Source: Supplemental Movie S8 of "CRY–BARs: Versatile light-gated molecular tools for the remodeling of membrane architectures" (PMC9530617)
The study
The authors fuse the I-BAR domain of MTSS1, which binds the plasma membrane lipid PIP2, to the blue-light-sensitive photoreceptor Cry2, which can self-associate in blue light, and to red fluorescent mCherry. They test how blue light affects these fusions and cell membranes in HEK293T cells and cultured mouse neurons.

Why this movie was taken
To test illumination of selected spots rather than the whole cell. Dissociated neurons from newborn mice (cortical in the methods; some legends say hippocampal) express Cry2-mCh-IBAR. Confocal; the grey signal is presumably mCherry, marking the fusion protein. Left panel, at the start only: still with circles marking illuminated regions and a 10 µm scale bar (caption says three regions; two are visible in the supplied first frame). Right panel: the time-lapse, clock 00:00 to 14:30 min:s. A 488 nm laser pulse (5% power) is given at 4:00 according to the caption; the related figure legend says 120 s. Frame interval not stated.

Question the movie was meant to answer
Does the distribution or brightness of the fusion protein, or the shape of the processes, change after local illumination, and if so where and when?

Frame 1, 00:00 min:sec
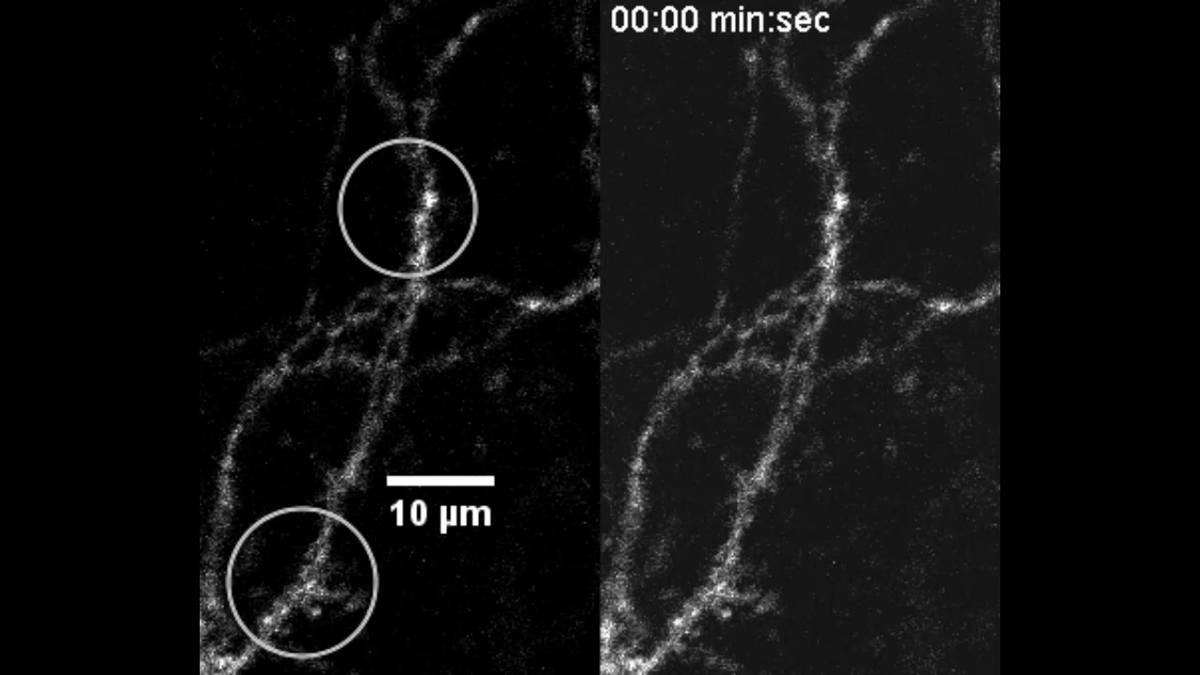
Neurites of cultured mouse neurons carry Cry2-mCh-IBAR here, and the mCherry signal shows where the fusion protein sits. In other work, the I-BAR domain of MTSS1 forms a curved dimer that binds PIP2 on the inner face of the plasma membrane and favours outward bending, helping to start filopodia and spine-like protrusions together with actin. Cry2 adds a switch: blue light makes it self-associate within seconds, and it reverts over minutes in the dark. Clustering could gather I-BAR domains and strengthen their grip on the membrane, so the 488 nm pulse asks whether the protein gathers or the neurites change shape only where lit, or whether the effect spreads by diffusion.

Before the pulse, the fusion protein already fills a network of thin, crossing neurites, fairly continuously but with uneven, grainy intensity. One bright spot lies on the neurite in the upper target region, so not every later punctum can be credited to light. In the lower region, the neurite already bears short side projections, possibly filopodia or young spines. Thicker stretches are probably brighter partly because they hold more membrane and cytoplasm, and at this resolution I cannot separate membrane-bound from soluble protein. Neurites outside the circles serve as internal comparisons.

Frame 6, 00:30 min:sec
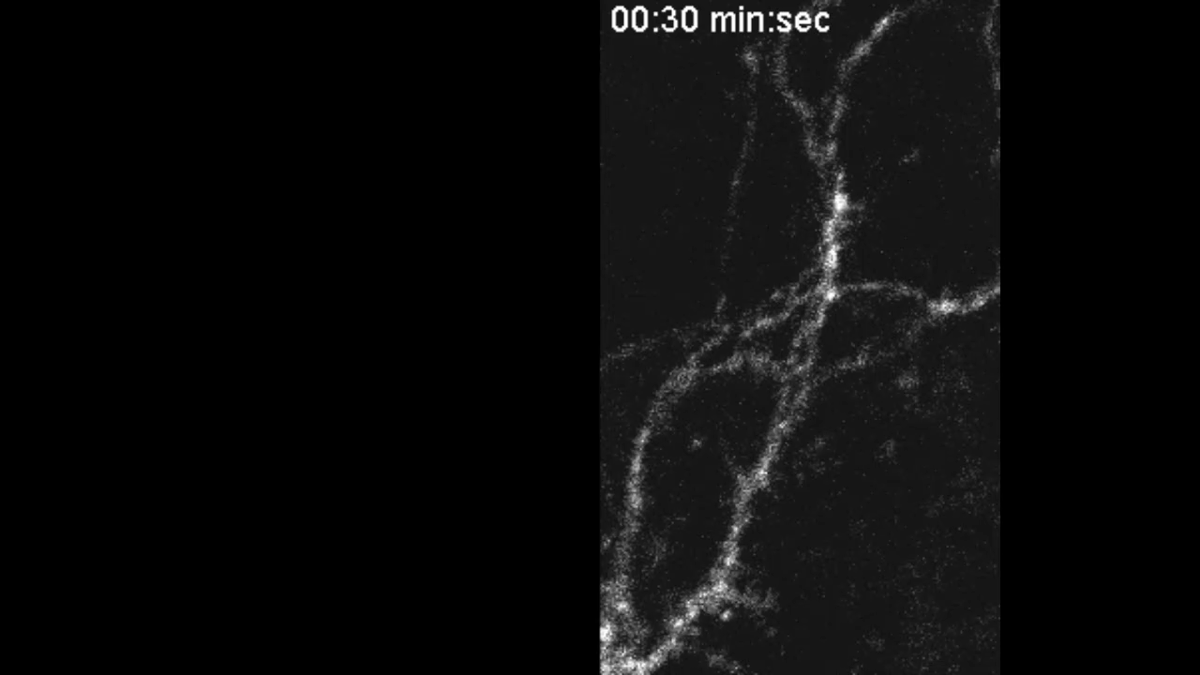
Before the pulse, the neurons hold Cry2-mCh-IBAR in an essentially steady pattern. The neurites keep their courses and crossings over these 30 seconds, and the bright spot in the upper target region stays in place, as does the small punctum beside the lower neurite. Both are therefore more than single-frame noise. They could be local protein accumulations or small membrane-rich swellings, and a stable pattern does not exclude molecules exchanging within it.

The upper neurite has faint side signal next to its bright spot that was less clear before, perhaps a fine filopodium, but one noisy frame cannot establish growth. The lower side projections persist without clear extension. The fusion protein looks slightly crisper along neurites both inside and outside the target regions, which fits a small focus or noise difference better than local clustering. This sets the baseline: a light effect must exceed this variation and favour the lit regions.

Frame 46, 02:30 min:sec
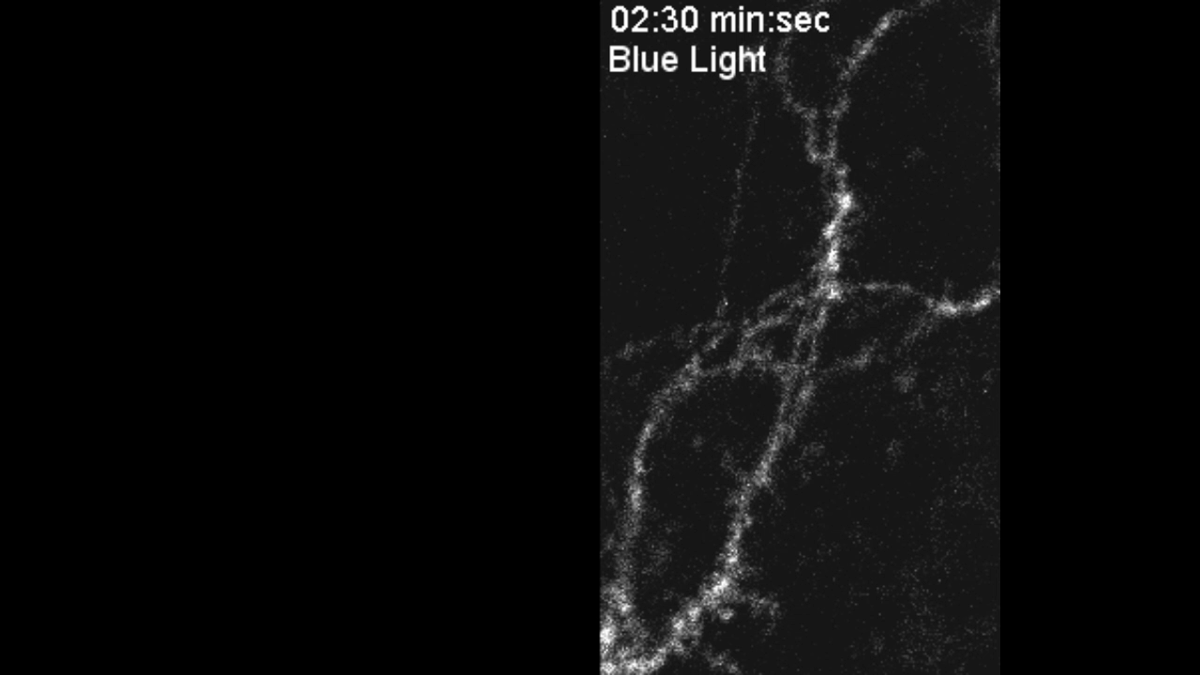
The neurites are remodelling slightly on their own, and Cry2-mCh-IBAR shows no clear gathering as the "Blue Light" label appears. That label at 02:30 puts the pulse nearer the legend's 120 s than the caption's 4:00, though I cannot tell whether this image was taken during or after it. Cry2 can associate within seconds, so a response might only be starting.

The upper neurite becomes slightly zigzag between its bright spot and the crossing below, and the two branches above it separate more clearly. Both shifts begin before the label, so they probably reflect ordinary neurite movement or a small focus change, not light. The faint side signal by the bright spot recurs through 01:30, making a real fine protrusion, perhaps a filopodium, more likely than I first allowed; it is less distinct now. The bright spot itself is no brighter, and the lower side projection persists, with its tip perhaps bent slightly.

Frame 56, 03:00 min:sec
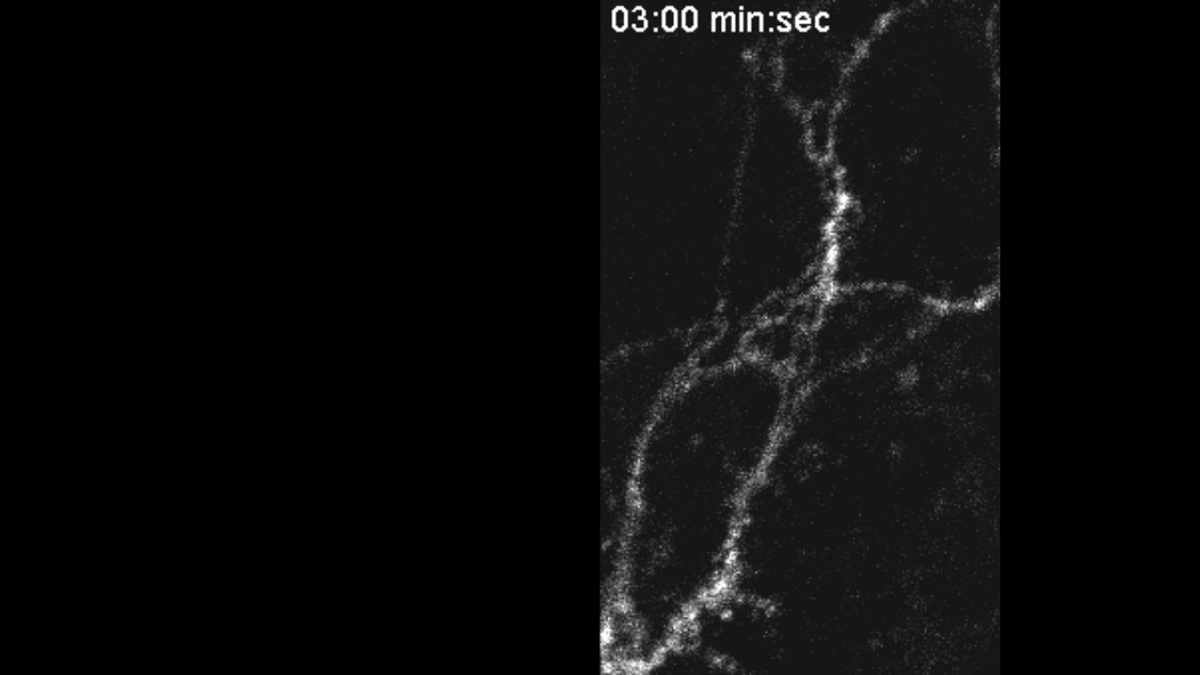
Within about 30 seconds of the light label, Cry2-mCh-IBAR begins to gather in both lit regions. Its total signal rises about 14% in the lower target and 7% in the upper one, beyond the 1–2% scatter of the first two minutes. Over the same interval the neurite between the targets loses about a fifth of its signal, while the left-hand neurite changes little. Gain inside the circles with loss outside is what Cry2 self-association would produce if it captured mobile fusion protein at lit membrane. A general focus change would not readily give opposite signs, although the field jogs about 0.1 µm at 02:30, so a slight tilt of the focal plane is not excluded. The onset also means that a pulse at 4:00 would come too late.

No new puncta stand out yet, and the bright spot keeps its place. The faint side signal beside it returns as a short, curved process, probably an existing filopodium moving through the focal plane, because it was seen before the pulse. The fine neurites around the crossing shift relative to one another, and a faint link spans the two branches above, perhaps a thin process or an overlap.

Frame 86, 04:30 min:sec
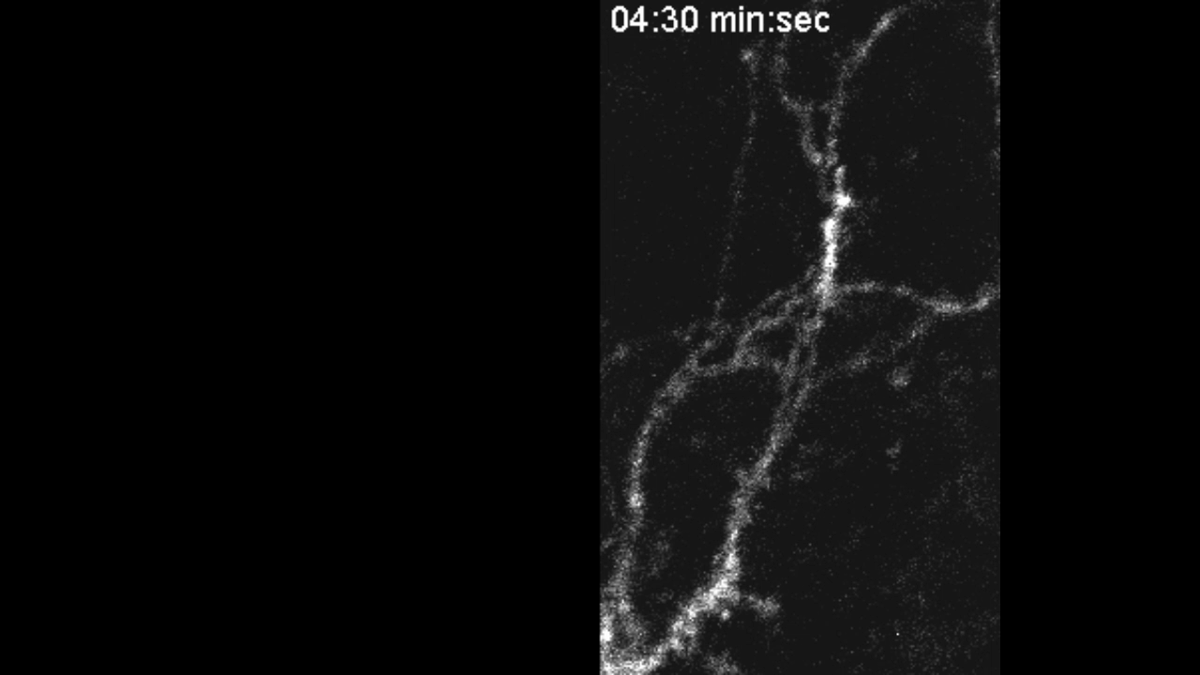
Cry2-mCh-IBAR keeps gathering in both lit regions, now about 19% above its starting signal in the upper target and 28% in the lower. In the upper target the protein strengthens between the bright spot and the crossing and also just above the spot, where the branches lie inside the circle. Farther up, outside it, the same branches dim slightly. The neurite between the targets stays about 15% down, and the right-hand neurite falls by about a fifth. This match between gain and the lit borders makes light-driven capture of mobile I-BAR protein the best explanation, though the upper stretch also straightens, so movement into focus may add to it.

In the lower target, the fusion protein rises by over a third where the side projection meets its parent, and the projection itself brightens by about 30% without clear extension. The left-hand neurite sharpens a small punctum, but its total signal is unchanged, so this looks like local variation. Strands below the crossing realign into two nearly parallel processes. The curved process beside the bright spot fades, so no light-induced protrusion is evident.

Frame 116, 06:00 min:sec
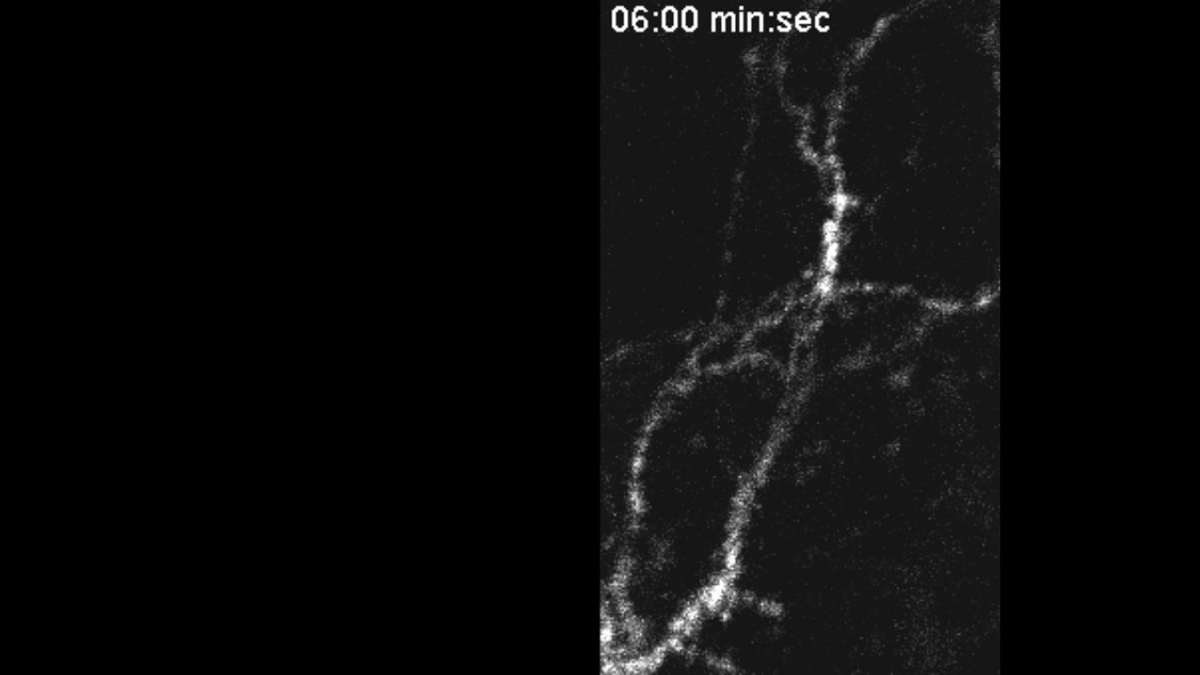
Both lit regions go on accumulating Cry2-mCh-IBAR, reaching about 26% above baseline in the upper target and 34% in the lower by 06:00. The neurite between them loses further signal, to roughly 70% of its starting level. The signal lost outside the targets is of the same order as the signal gained inside, as expected if the protein is redistributing rather than simply coming into focus. The upper gain also remains when signal is summed across the full width of the process, so tighter bundling of the same neurites cannot by itself explain it. Cry2–I-BAR assemblies probably act as a sink, trapping protein that diffuses in from unlit stretches.

The upper streak looks strong and slightly segmented. In the lower target, the base of the side projection is half as bright again as before light, and the projection's tip becomes a compact, brighter knob with little change in length. A short stub beside the upper bright spot is clearer, where a process was seen before the pulse. The left-hand neurite keeps a slightly brighter punctum, but its total signal stays flat, so it shows no comparable enrichment.

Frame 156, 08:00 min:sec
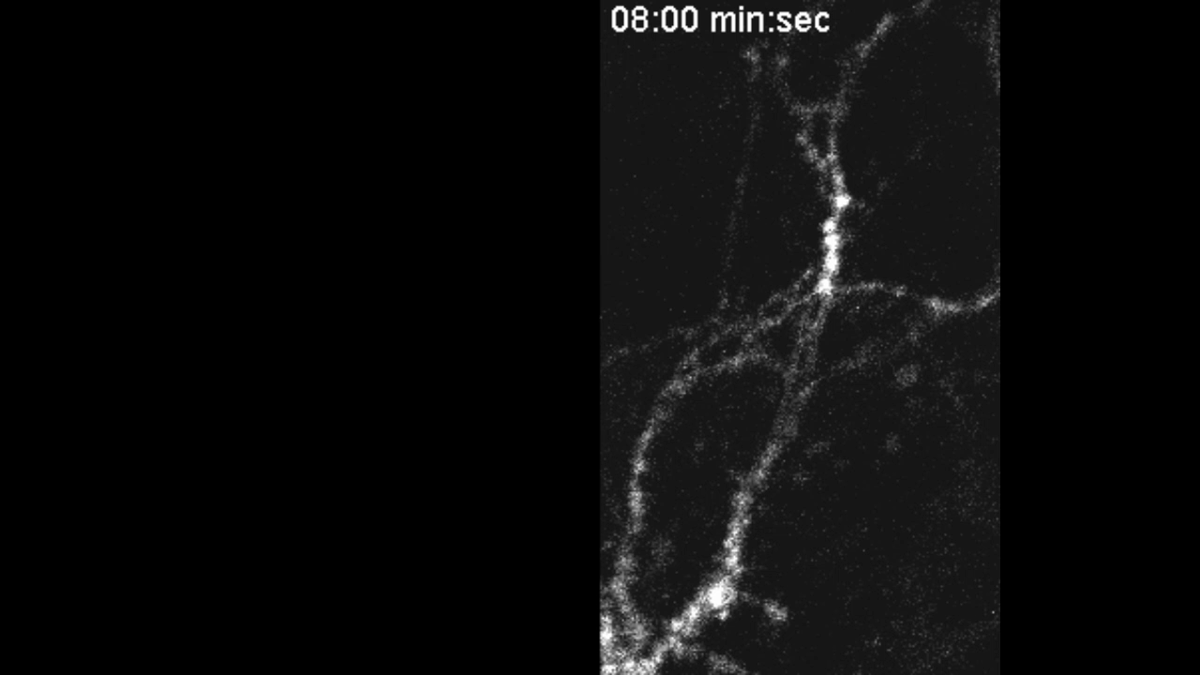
Both targets hold their Cry2-mCh-IBAR about five and a half minutes after the light label. The upper target levels off near 26% above baseline, while the lower climbs to about 40%. The neurite between them stays near 70% of its starting signal, so the depletion beside the lit stretches is lasting too. The upper streak is divided into short beads at 08:00, as it was in part at 06:00. I-BAR assemblies or small varicosities would both look like this.

The left-hand neurite stays at its starting brightness, which shows that bleaching is slight there and that enrichment is selective for the lit regions.

In the lower target, the fusion protein forms a rounder patch, about 60% brighter than before light, where the side projection meets its parent. The projection's neck dims by about half while its tip stays bright and sits some 0.5 µm farther out, a small shift that could be bending or slight extension. A faint link again joins the two branches above the bright spot, as at 03:00, while the short stub beside that spot fades.

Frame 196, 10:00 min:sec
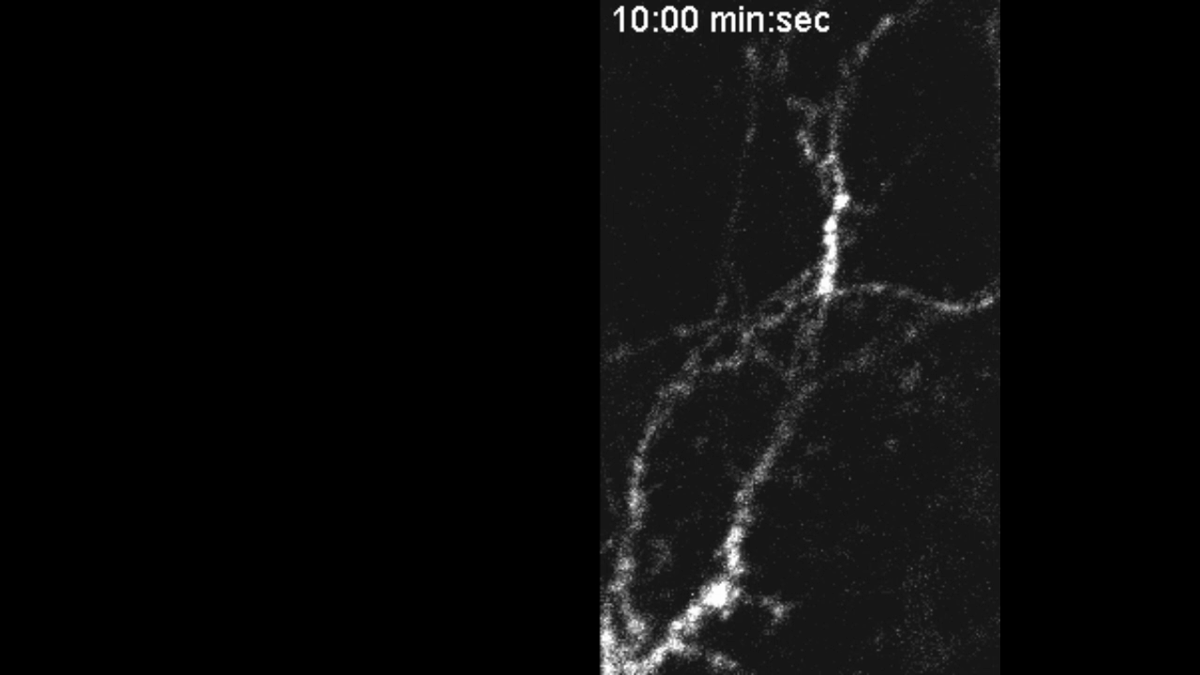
The lower target draws in more Cry2-mCh-IBAR, now about 55% above baseline, while the upper one holds near 30%, seven and a half minutes after the light label. In the lower target the gain spreads up the parent neurite as far as the circle's border. Just beyond that border the same neurite is nearly 30% dimmer than at the start, and between the targets the loss reaches about 40%. A step of opposite sign at the edge of illumination is strong evidence for local trapping. In other work small Cry2 aggregates come apart within 10 minutes of darkness, but large ones can last at least an hour (PMC5601944), so assemblies held at the membrane could outlive the pulse.

The beads in the upper streak partly merge from 09:00, so they do not show progressive coalescence. The projection's tip becomes looser and more irregular, as a motile filopodium or young spine might. A thin process at the lower edge of that target has more than doubled in signal without a lasting gain in length, so it is filling rather than growing.

Elsewhere, the link between the upper branches opens, and left-hand strands meet at a sharper crossing. The stub beside the bright spot returns.

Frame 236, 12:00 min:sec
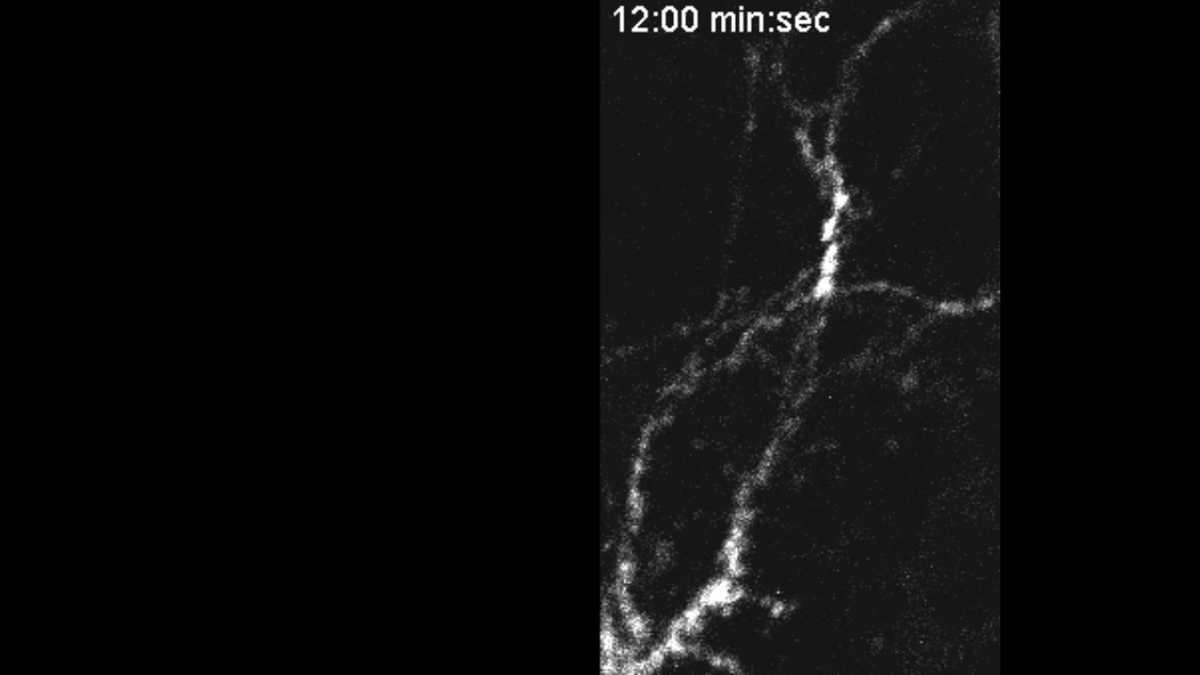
Both targets keep their Cry2-mCh-IBAR nine and a half minutes after the light label: the upper at about 30% above baseline, the lower still climbing, to about 62%. From 11:30 the upper streak divides again, and by 12:00 it forms several short, slanted segments with dimmer gaps. Having beaded at 08:00 and merged by 09:00, the protein seems to shift reversibly between these patterns. Intertwined neurites moving over one another could do this as readily as I-BAR assemblies, but such movement would not explain the total gain or the loss next door, where the neurite between the targets is down by over 40%.

In the lower target, the patch at the base of the side projection persists and becomes less round. The projection's neck stays thin and its tip becomes compact again, about three times as bright as before light. The thin process at the target's lower edge is nearly three times its starting signal.

Unlit neurites keep remodelling: the left-hand strands lose their sharp crossing, and the link between the upper branches re-forms. None gains protein as the targets do; the right-hand neurite stays about a third below its starting signal. Shape changes therefore do not require local light, whereas enrichment largely follows it.

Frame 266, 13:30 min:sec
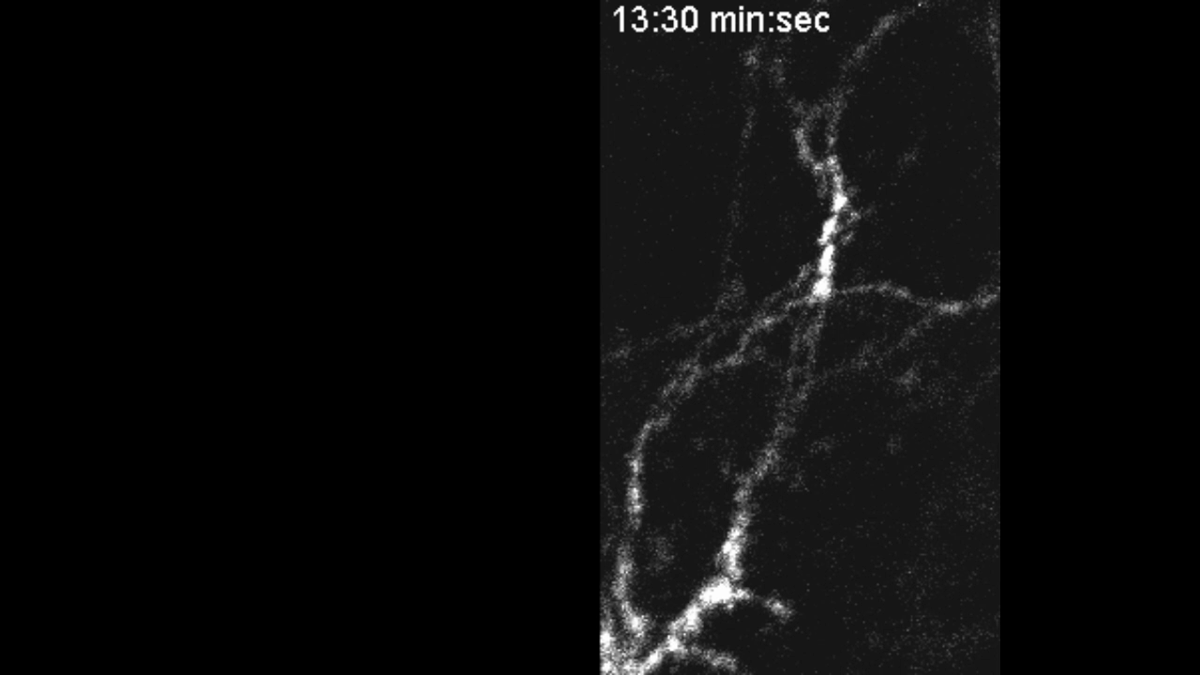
Both targets hold their gain 11 minutes after the light label, the upper at about 33% above baseline and the lower at about 67%, and the neurite between them stays over 40% down. The upper segments keep nearly the same arrangement from 12:00 to 13:30, so the protein pattern has settled. Small Cry2 aggregates should have loosened by now, so the lack of any loss points to large or membrane-stabilised assemblies. Extra membrane drawn into these stretches could also contribute.

Beside and below the bright spot, several fine side processes become distinct and remain visible from 12:30, with more signal than that flank usually held before the pulse. Side signal has come and gone here since the start, so they may be old filopodia filling with protein, but they now persist.

In the lower target, the side projection's thin neck fills in between 13:00 and 13:30, while its tip remains a bright knob. Fusion protein may be redistributing along it, or the neck may have moved back into focus. Its reach changes little in this interval.

Away from the targets, the right-hand neurite dims a little further, and the strands below the crossing separate again into two parallel processes.

